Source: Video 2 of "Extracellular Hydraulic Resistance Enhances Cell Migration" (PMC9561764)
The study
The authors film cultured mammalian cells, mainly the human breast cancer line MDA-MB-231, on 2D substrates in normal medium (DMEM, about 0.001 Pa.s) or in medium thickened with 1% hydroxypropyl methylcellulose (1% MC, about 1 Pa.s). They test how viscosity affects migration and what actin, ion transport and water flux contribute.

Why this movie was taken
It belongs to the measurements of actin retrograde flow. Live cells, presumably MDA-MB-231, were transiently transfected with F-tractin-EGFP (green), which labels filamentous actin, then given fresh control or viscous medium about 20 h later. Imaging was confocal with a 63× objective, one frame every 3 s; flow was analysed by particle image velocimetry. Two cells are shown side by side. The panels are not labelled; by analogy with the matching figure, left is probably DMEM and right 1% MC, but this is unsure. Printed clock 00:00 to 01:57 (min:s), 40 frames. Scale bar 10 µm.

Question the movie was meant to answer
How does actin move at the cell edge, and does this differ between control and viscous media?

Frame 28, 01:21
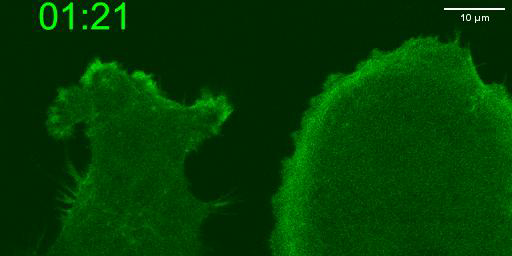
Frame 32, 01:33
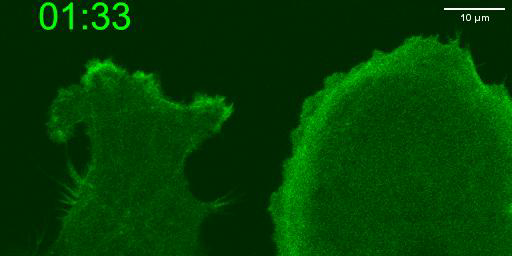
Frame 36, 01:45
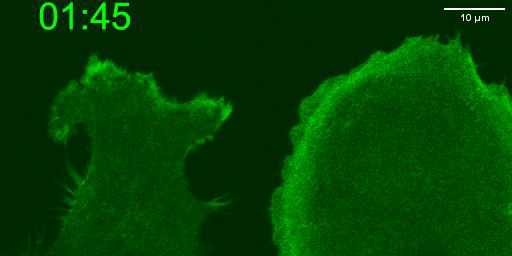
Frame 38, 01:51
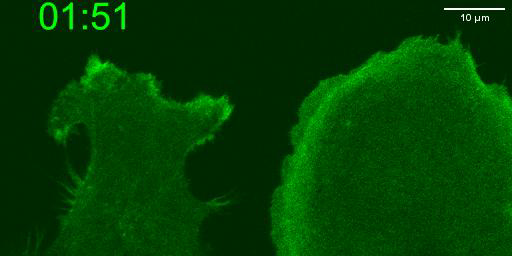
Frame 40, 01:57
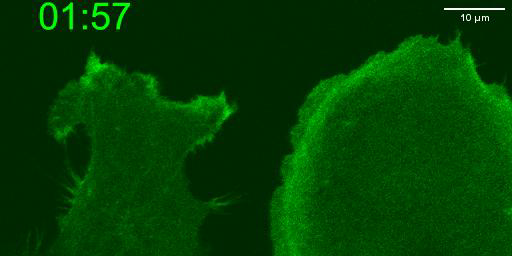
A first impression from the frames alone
An actin-poor lip advances while the dense actin band behind it stays put. From about 01:12 the lip pushes out by roughly a micrometre, while the band holds its place and a dimmer strip widens between them. A classical lamellipodium is usually richest in actin at its outermost edge, so the order here is inverted. The lip may be sparse branched network, thin membrane over little actin, or a low-amplitude pressure- or water-driven bulge. The last option matters because the study tests ion and water transport. The lip may also look dim only because it is thin, and the band bright because it is thick.

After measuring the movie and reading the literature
A thin actin lip grows beyond a still band
In one cell in thick medium, a faint edge sheet grows out by about a micrometre while the bright actin band behind it hardly moves; the sheet carries actin-label signal as soon as it appears, so it looks more like an ordinary protruding actin sheet than an actin-empty bulge, though the cause was not tested.

First, what could not be tested. Whether actin assembly or water drives this lip needs a membrane or volume marker and perturbations, and the movie has one channel, one plane and one cell per condition. The five other movies do not resolve edge actin. The cause is therefore inferred.

The motion itself is real. In the right-hand cell, identified by the supplement as the 1% methylcellulose cell, the upper shoulder of the edge moves out by about 1 um late in the movie, against noise of 0.08 um. The band behind it holds its average position; lobe by lobe its peak slips rearward by 0.08-0.25 um in 4 of 4. Drift and focus are unlikely, because the interior is still and a neighbouring arc retracts meanwhile. The cell brightens abruptly at frame 32, but most of the shoulder advance comes earlier.

The description needs two corrections. The lip is fainter than the band, about half, but it is not empty: about twice the deep interior in the late lips, although only 1.6 times in the early ones, and brighter than the adjacent interior in 3 of 4 lobes. Secondly, the advance is not a single event starting at 01:12: two of four lobes peaked before then, and 3 of 4 retracted before advancing.

A bulge that starts empty and fills later should brighten with age. In 51 columns followed for 18 s the ratio went from 2.03 to 2.09, while a simulated filling lip went from 1.00 to 2.00 in the same measure. This argues against delayed filling, but band glare, soluble label or a slow bulge filled as it grows are not excluded. Against a textbook lamellipodium, no lobe of four has more signal at its outer rim than in its middle.

On balance I favour, at about 75%, a thin actin sheet working in front of a lamellar band. That arrangement is known: lamellipodia protrude ahead of a lamellum boundary that advances on new adhesions (PMC2535565), and cycles ahead of arcs have been modelled (PMC3914813). Work on the same cell line at 8 cP reports a dense, actin-rich edge instead (PMC9646524). The DMEM cell also has its brightest actin behind its edge, so the order is not special to thick medium. Figure 2D pictures what is probably the same cell with a wider dim apron and a thin brighter margin; no passage read describes it. What is left as new is one further example, in one cell, with no demonstrated link to viscosity or water flux.

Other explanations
1. Pressure- or water-driven bulge with little actin, about 12%. For: edge advances without the band; no tip peak in 4 of 4 lobes; the study's water-flux model. Against: no delayed filling in 51 columns where a simulated filling lip was detectable; 4.5 um/min is slow for a bleb (established knowledge); 3 of 4 sites retract and regrow. Not excluded: soluble F-tractin or band glare could supply the lip signal, and a slow bulge that is filled as it grows would look the same.
2. Thickness alone makes lip dim and band bright. Compatible with the main explanation; cannot be tested with one channel.
3. Dorsal ruffle rather than attached sheet, about 10%. One plane cannot separate them.
4. Focus or gain change, about 3%. Against: neighbouring arcs move oppositely, most of the shoulder advance precedes the frame-32 jump, band/interior constant.
5. Viscosity-specific effect: untestable, 1 cell per condition. The DMEM cell also has its brightest actin behind the edge (about 1.2 um, against about 2 um), so a peak behind the edge is not unique to the viscous cell.

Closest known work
Nearest: PMC2535565 (Alexandrova 2008; opened). Same: lamellipodium protrudes ahead of a distinct, often scalloped lamellipodium/lamellum boundary differing in actin density, and the boundary advances when new adhesions form. Differs: spreading cells, ordinary medium, adhesion markers. Left as new: only that a similar layout and motion is seen in 1 cell in 1% MC.
PMC3914813 (opened): model of repeated protrusion and retraction ahead of arcs fitted to Burnette et al.; cites edge cycles of one to two minutes and travelling bulges. Differs: 5-10 um amplitude and about 10 min cycles in the fitted data.
PMC9646524 (Bera 2022; opened): MDA-MB-231 at 8 cP; faster lamella growth, slower retrograde flow, fewer retractions, dense ARP2/3 network at the edge. Differs, and partly against this case: reports an F-actin-rich edge; no dim lip in the passages read.
PMC3616121 (AQP9; opened): water-linked filopodia first devoid of actin, filled later. Differs: here signal is present at first appearance.
PMC9561764 (source; opened): pictured, not described in the passages read.

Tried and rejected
Drift, saturation, repeated frames and brightness jumps as causes. A bright outer rim: suggested by smoothed pictures but present in 0 of 4 lobes by measurement, so dropped. 'Lip brighter than adjacent interior' as a general statement: narrowed to 3 of 4 lobes. 'Cycles at every site': narrowed to 3 of 4. The first age test lost columns with age (67 to 1), so it was replaced by a fixed cohort with a synthetic control. Left-versus-right as evidence on viscosity: dropped, 1 cell each. Flow inside the lip: not resolved.

